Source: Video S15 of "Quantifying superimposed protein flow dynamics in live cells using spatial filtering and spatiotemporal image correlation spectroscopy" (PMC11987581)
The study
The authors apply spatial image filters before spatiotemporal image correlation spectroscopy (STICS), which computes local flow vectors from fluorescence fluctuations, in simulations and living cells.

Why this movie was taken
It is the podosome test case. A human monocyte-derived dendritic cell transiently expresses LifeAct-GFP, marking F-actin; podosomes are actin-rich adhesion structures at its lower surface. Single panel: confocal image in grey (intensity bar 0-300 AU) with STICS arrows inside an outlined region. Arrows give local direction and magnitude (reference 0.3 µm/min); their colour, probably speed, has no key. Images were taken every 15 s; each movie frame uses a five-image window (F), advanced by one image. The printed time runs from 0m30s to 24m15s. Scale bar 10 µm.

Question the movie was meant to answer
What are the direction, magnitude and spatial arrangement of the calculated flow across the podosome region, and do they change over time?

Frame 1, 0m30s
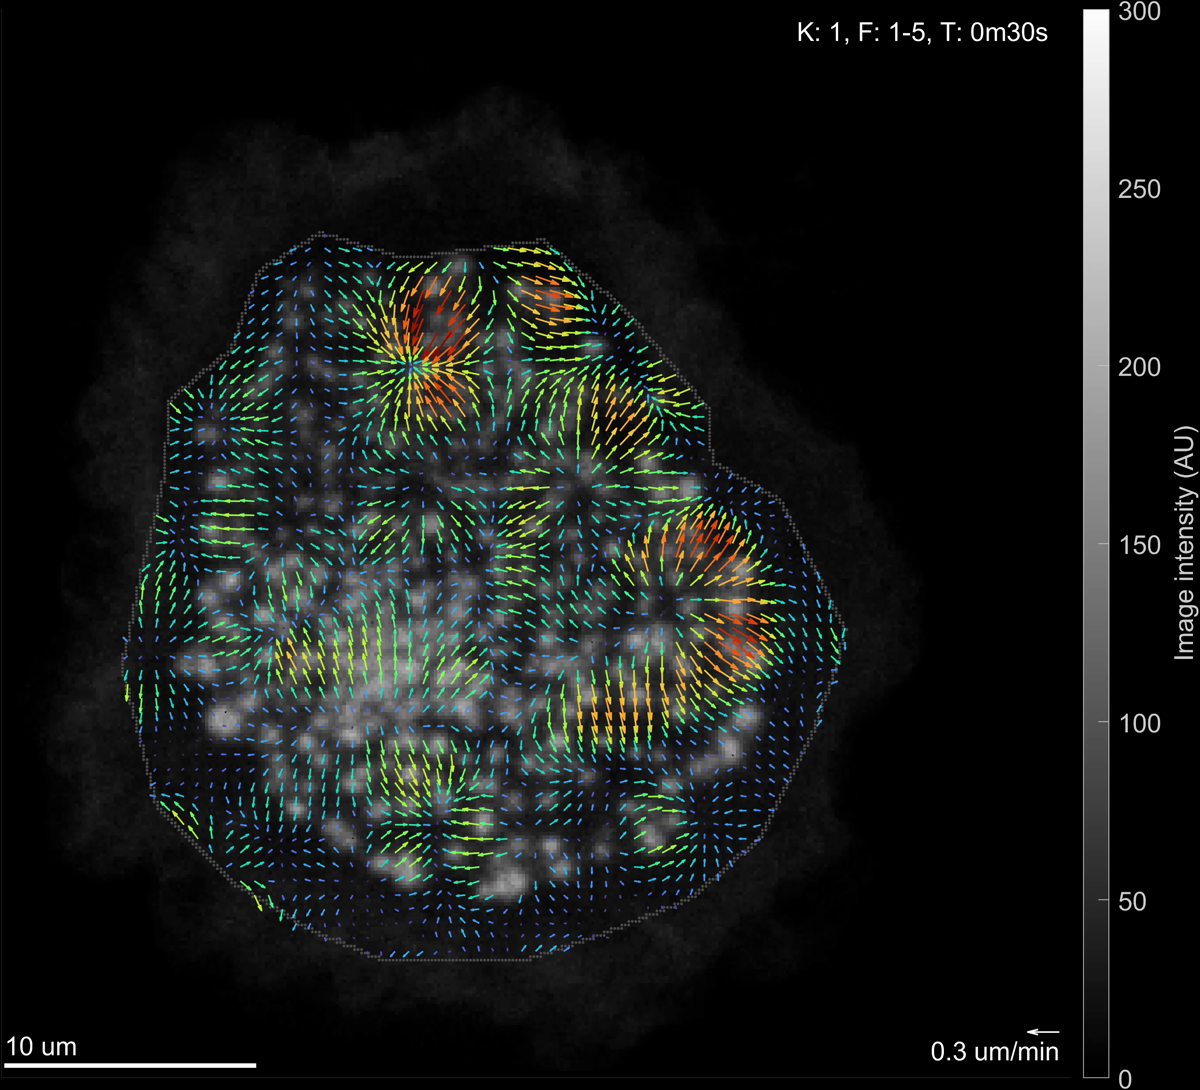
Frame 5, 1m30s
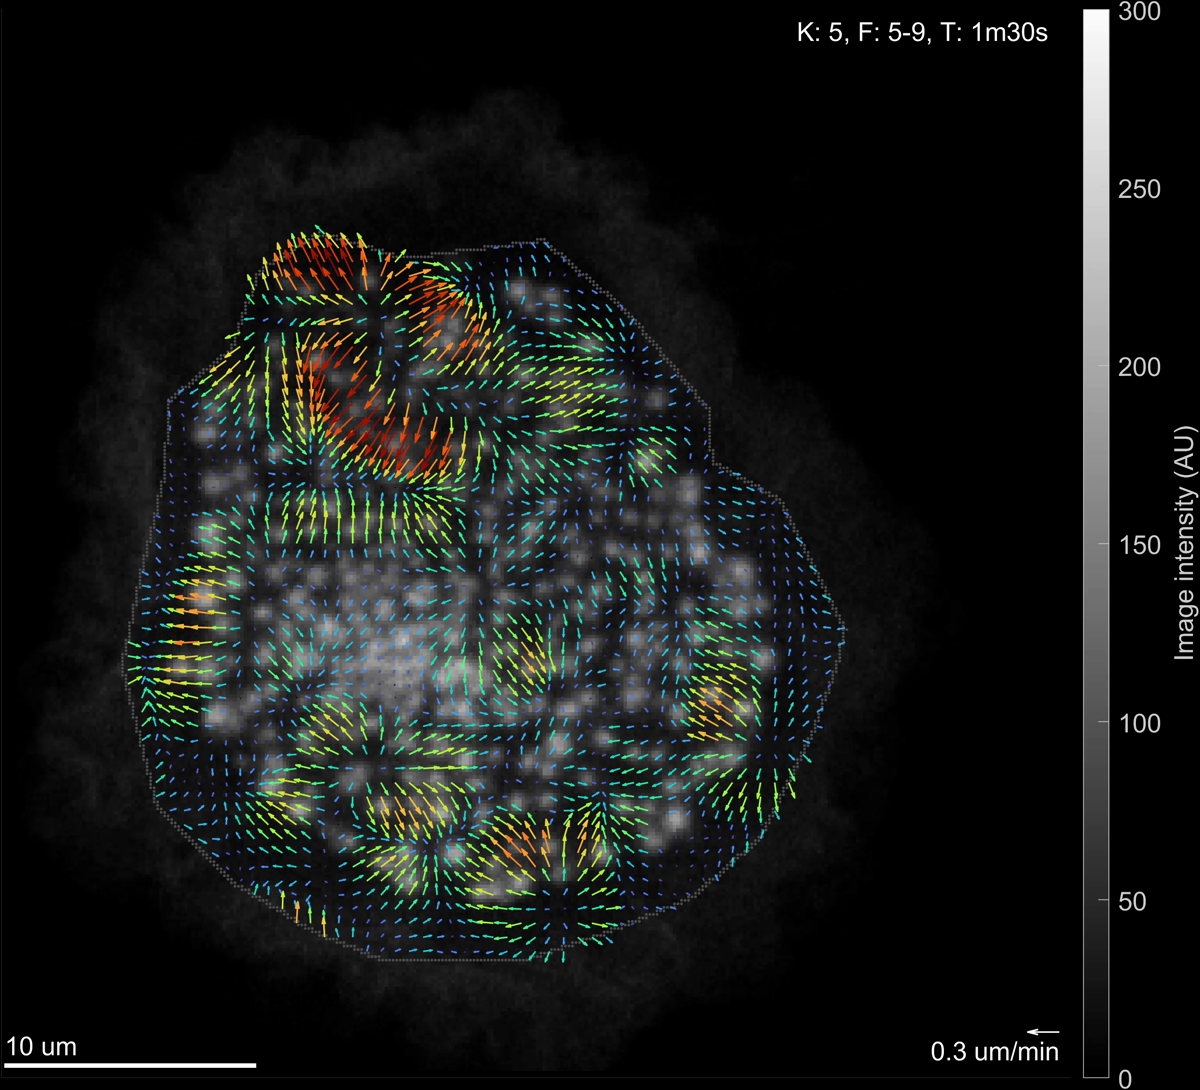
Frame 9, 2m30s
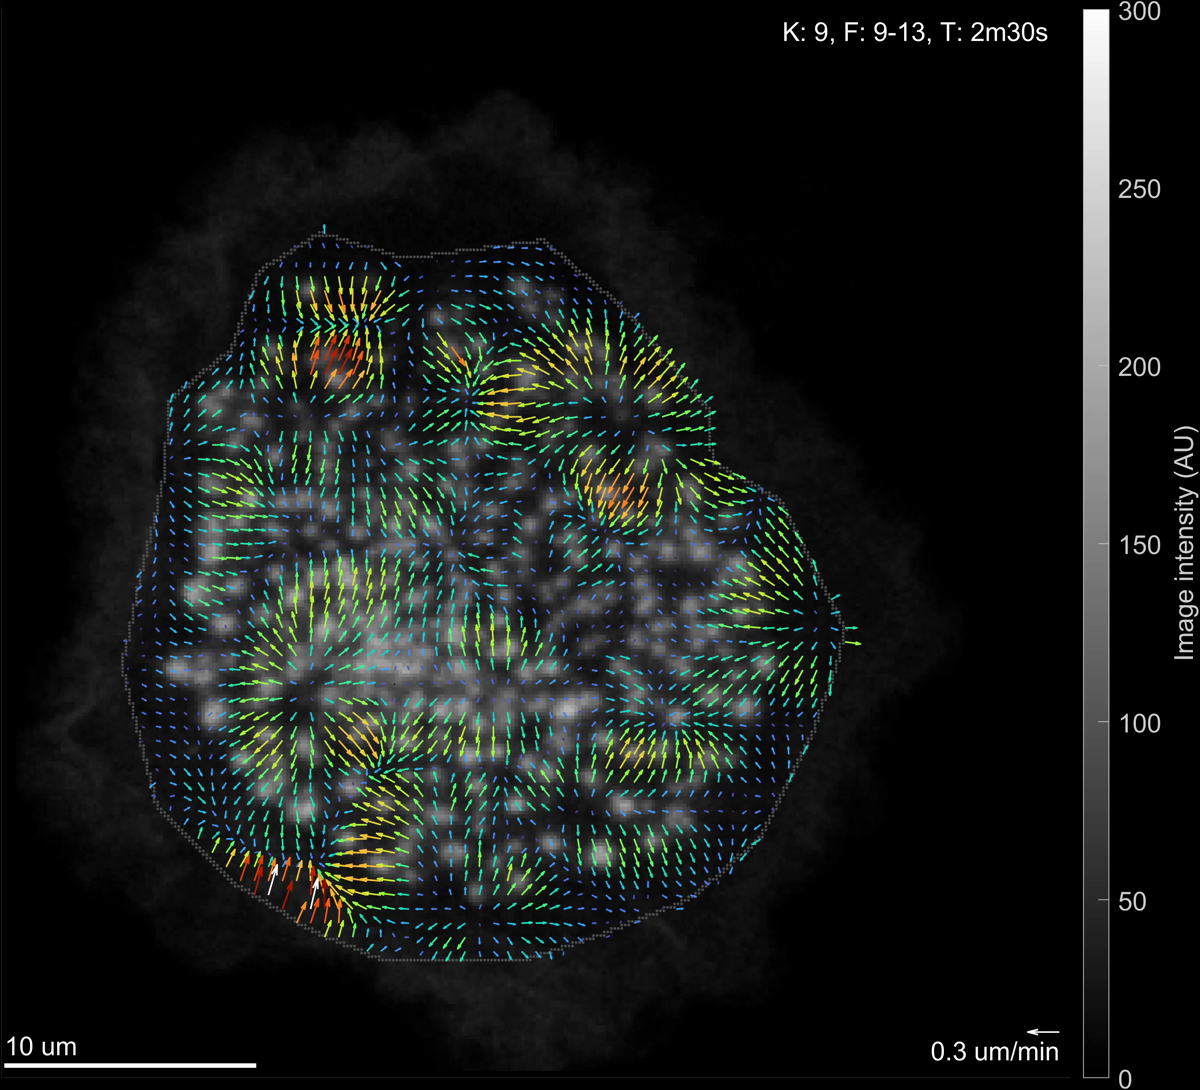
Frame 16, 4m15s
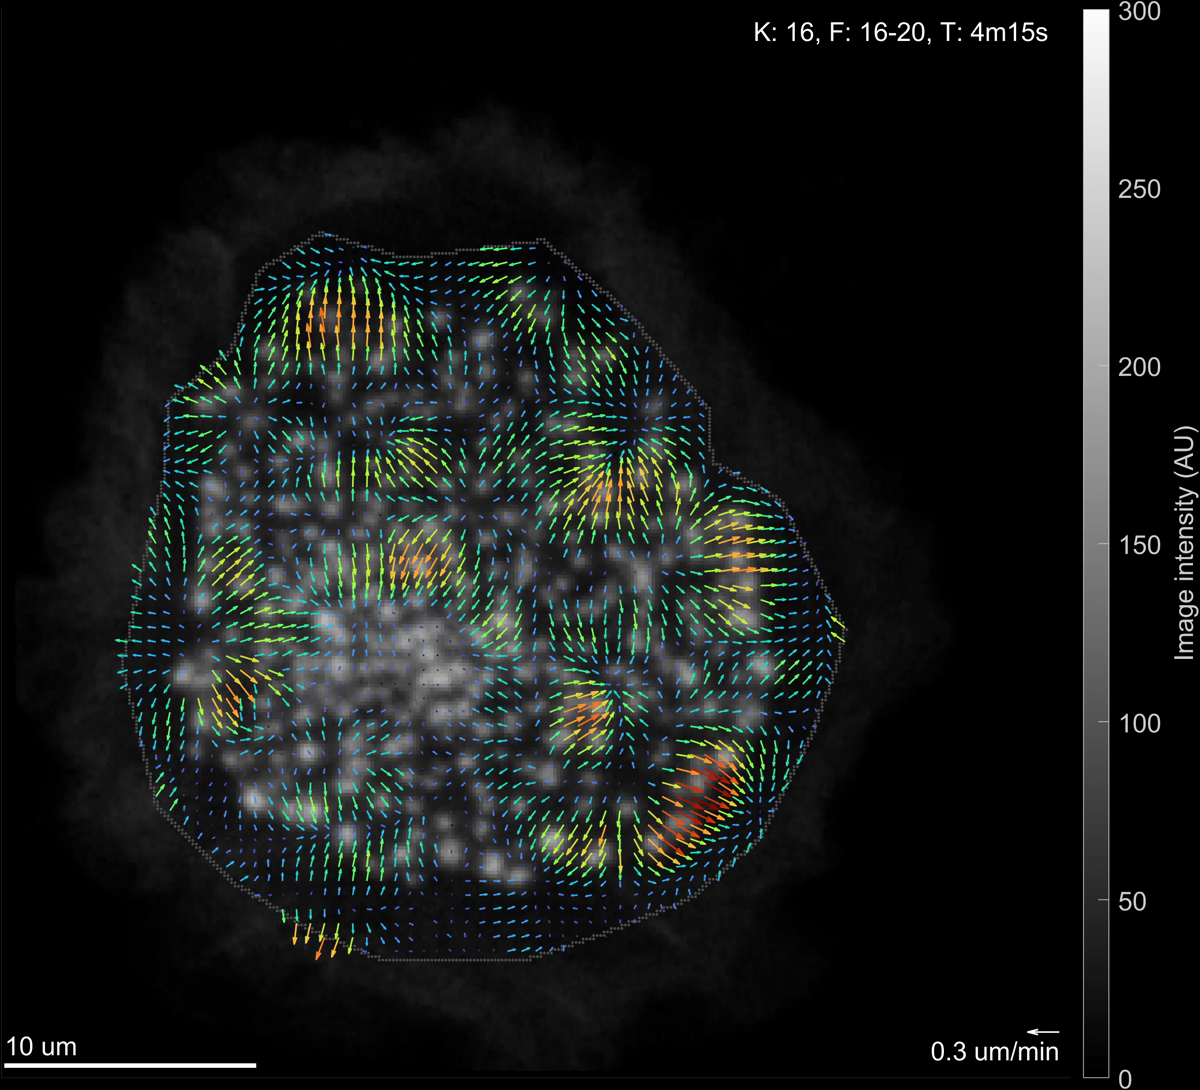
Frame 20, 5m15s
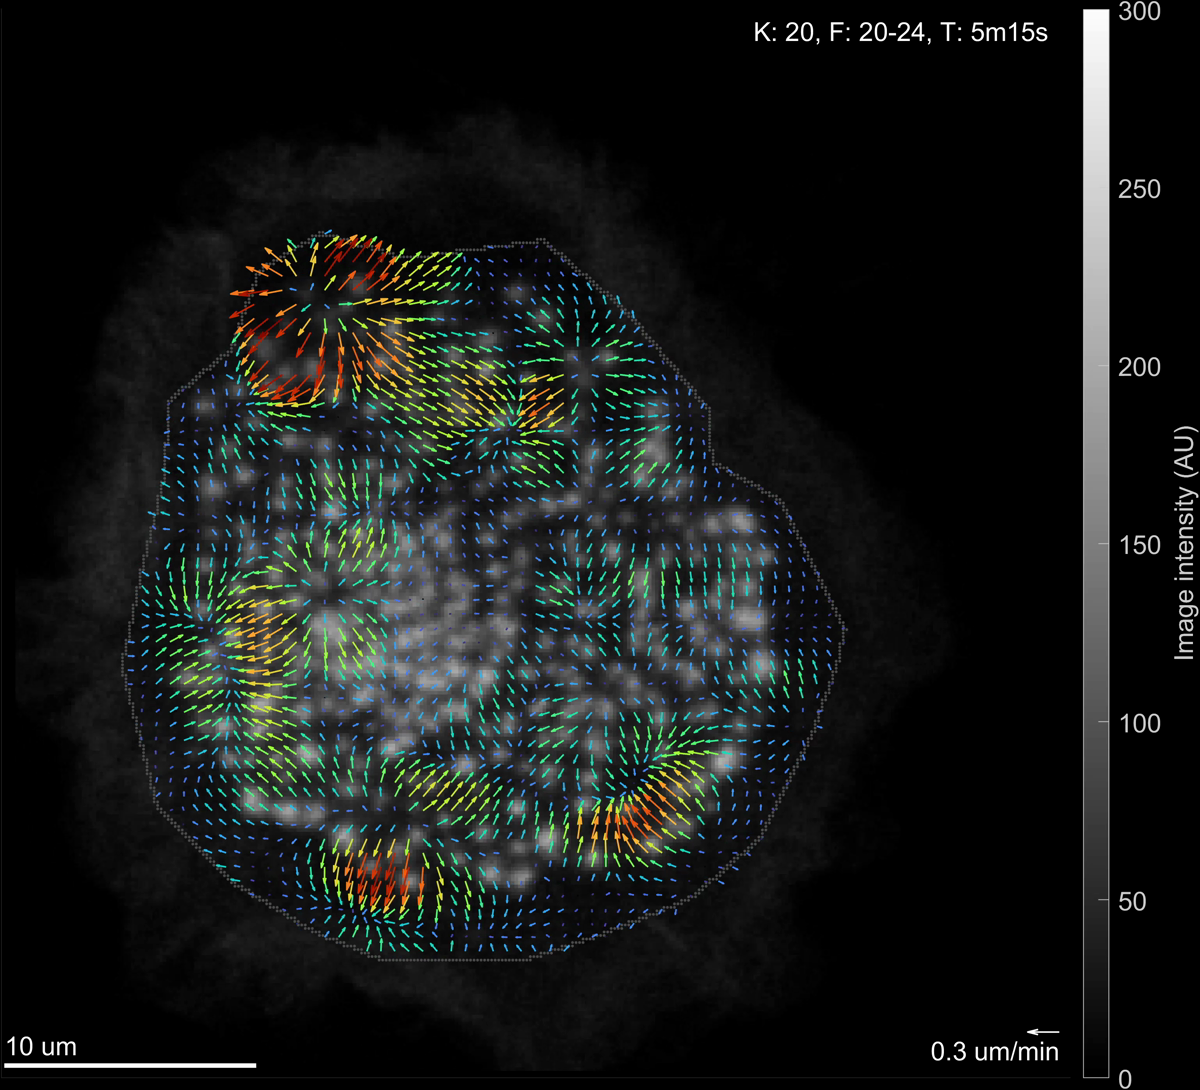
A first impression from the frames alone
Apparent flow behaves as a map of coming actin gain and loss, not of moving podosomes. Seen: vectors leave patches that dim and enter patches that brighten, and bright cores often remain once the vectors fade. Earlier measurements in the notes give cores about 0.04 µm/min along the flow where vectors read 0.2 to 0.3, and gain or loss of about a quarter per minute at the strongest convergences or divergences. Established: podosome actin rises and falls in neighbour-coupled waves. Inference: a vector method built for transport is reporting the spatial gradient of assembly phase, so its divergence could serve as a podosome turnover map. Blurring over about 2 µm would favour this by merging neighbouring cores.

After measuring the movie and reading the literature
Flow arrows chart actin brightening, not moving podosomes
In the one cell filmed, arrows that look like flowing actin follow how the centre of brightness shifts within a 4.5 µm square as slowly moving actin spots brighten and fade, so they show brightness gain or loss at that moment and do not forecast it or measure travel speed.

Podosomes are small actin columns whose brightness rises and falls. This movie overlays arrows, computed from blurred images of one dendritic cell, that look like actin streaming between them. The first reader proposed that they chart coming actin gain and loss, not moving podosomes.

What could not be tested comes first: actin was not photoactivated, the authors' code is unpublished, and there is no second cell.

The pixel observation holds in this cell. Over 96 windows, regions where arrows converge brighten and regions where they diverge dim (r 0.71; shifted nulls near zero). Tracked cores show it more weakly (r 0.52). They move 0.06 µm/min along arrows reading 0.22; the overall slope is 0.22, small but not zero. The tracker recovered imposed motion with slope 0.99, though it misses vanishing cores.

'Coming' fails. The relation peaks at zero lag, reverses a minute later and adds nothing to prediction.

The arrows follow the movement of the brightness centroid inside the 4.48 µm analysis square: r 0.88, median cosine 0.98, although they are 0.71 of the predicted length. Transport-type optical flow explains them poorly, r 0.15. My STICS without local mean subtraction reproduces drawn arrows at r 0.92; versions with it do not. Simulated cores that never move, given measured brightness, reproduce them at r 0.79. Unsynchronised fixed cores still give the convergence-gain link, r 0.88, so it needs no wave (three windows, one realisation).

Several results limit this. Carried cores, uniform drift and noise also give the link, so it cannot exclude transport, and for an unfiltered 3 µm wave its sign reversed. Core tracking, and the very short arrows that carried cores produce, speak against transport of cores but not of molecules. In my replica an ideal 10 µm, 2 µm/min wave gave arrows pointing both ways, averaging 0.02-0.04 µm/min, so arrow speed there is not wave speed.

Original-image arrows of the same cell show the relation more weakly.

The source paper already separates intensity change from podosome displacement; Figure 5 shows it. Its other figures were read as captions only. I found there no lag, divergence relation, centroid relation or fixed-core control, and it describes arrows as following the wave. A later paper reads such magnitudes as wave dynamics, alongside an independent estimate that agrees under drugs; an earlier one reports directional spread of photoswitched vinculin. Limited searches found no statement of the centroid relation.

Seen: simultaneous link, slow tracked cores, centroid relation. Untested: assembly as cause, molecular exchange, focus change. What remains new is mainly a caution about measuring speed.

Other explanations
Cores carried at arrow speed: tracked cores move about a fifth to a quarter of it, with a working positive control, and carried simulated cores give arrows that are too short; 5%.
Arrows forecast later gain or loss: zero-lag peak, reversal, no added prediction; 3%.
Arrows give direction and speed of a travelling wave (the paper's reading): in one ideal 10 µm, 2 µm/min rightward wave, arrows pointed right at 62% of nodes, mean 0.02-0.04 µm/min, and changed with ROI; real arrows fit normal optical flow poorly. Simulated with my replica only; waves themselves may exist; 10%.
Actin molecules exchanged between cores: not excluded by brightness; untested.
Vertical podosome motion or focus change rather than assembly: not excluded, one plane only.
Noise, drift or misregistration: shifted nulls near zero; noise-only fixed cores give arrows of 0.003 µm/min; under 2%.

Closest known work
Nearest: PMC11987581 (source, opened). Same: separates intensity change from podosome displacement. Left as new: the quantified window-centroid relation, the zero lag, and fixed cores sufficing in simulation.
PMC5062568 (opened, passages): twSTICS on DC podosomes; 'flow' means directionality of fluorescent features, not polymerisation flow; photoswitched vinculin spreads directionally, which favours some molecular transport and goes against a pure no-transport reading. No fixed-core or divergence test in the passages read.
PMC10202956 (opened, passages): same sigma-7 filter and STICS; reads magnitudes as wave dynamics speed under drugs and stiffness, and also estimates wave speed independently as wavelength over period, which fell likewise under drugs.
PMC4567080 (abstract only, not opened): optical flow with intensity sources and sinks.
PMC11882080 (abstract only, not opened): actin-wave features in Dictyostelium.

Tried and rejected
STICS with window-mean or temporal-mean subtraction matched arrows poorly; its first simulation ended after one line, with link r only 0.09 on the real data, and was discarded. One run returned nothing. Forecasting by divergence rejected. Normal optical flow and static gradient rejected. Convergence-gain link as proof against transport rejected: carried, drifting and noise-only cores also give it. Unfiltered 3 µm wave: link sign reversed at ROI 32 (-0.99) but 0.99 at ROI 24; set aside as an argument because the filter would strongly damp it, but it limits the link. A third section of s012 also follows the centroid (mean cosine 0.27; one null 0.05), but its title was not read, so it is not counted. Heterogeneity-map control not measured.

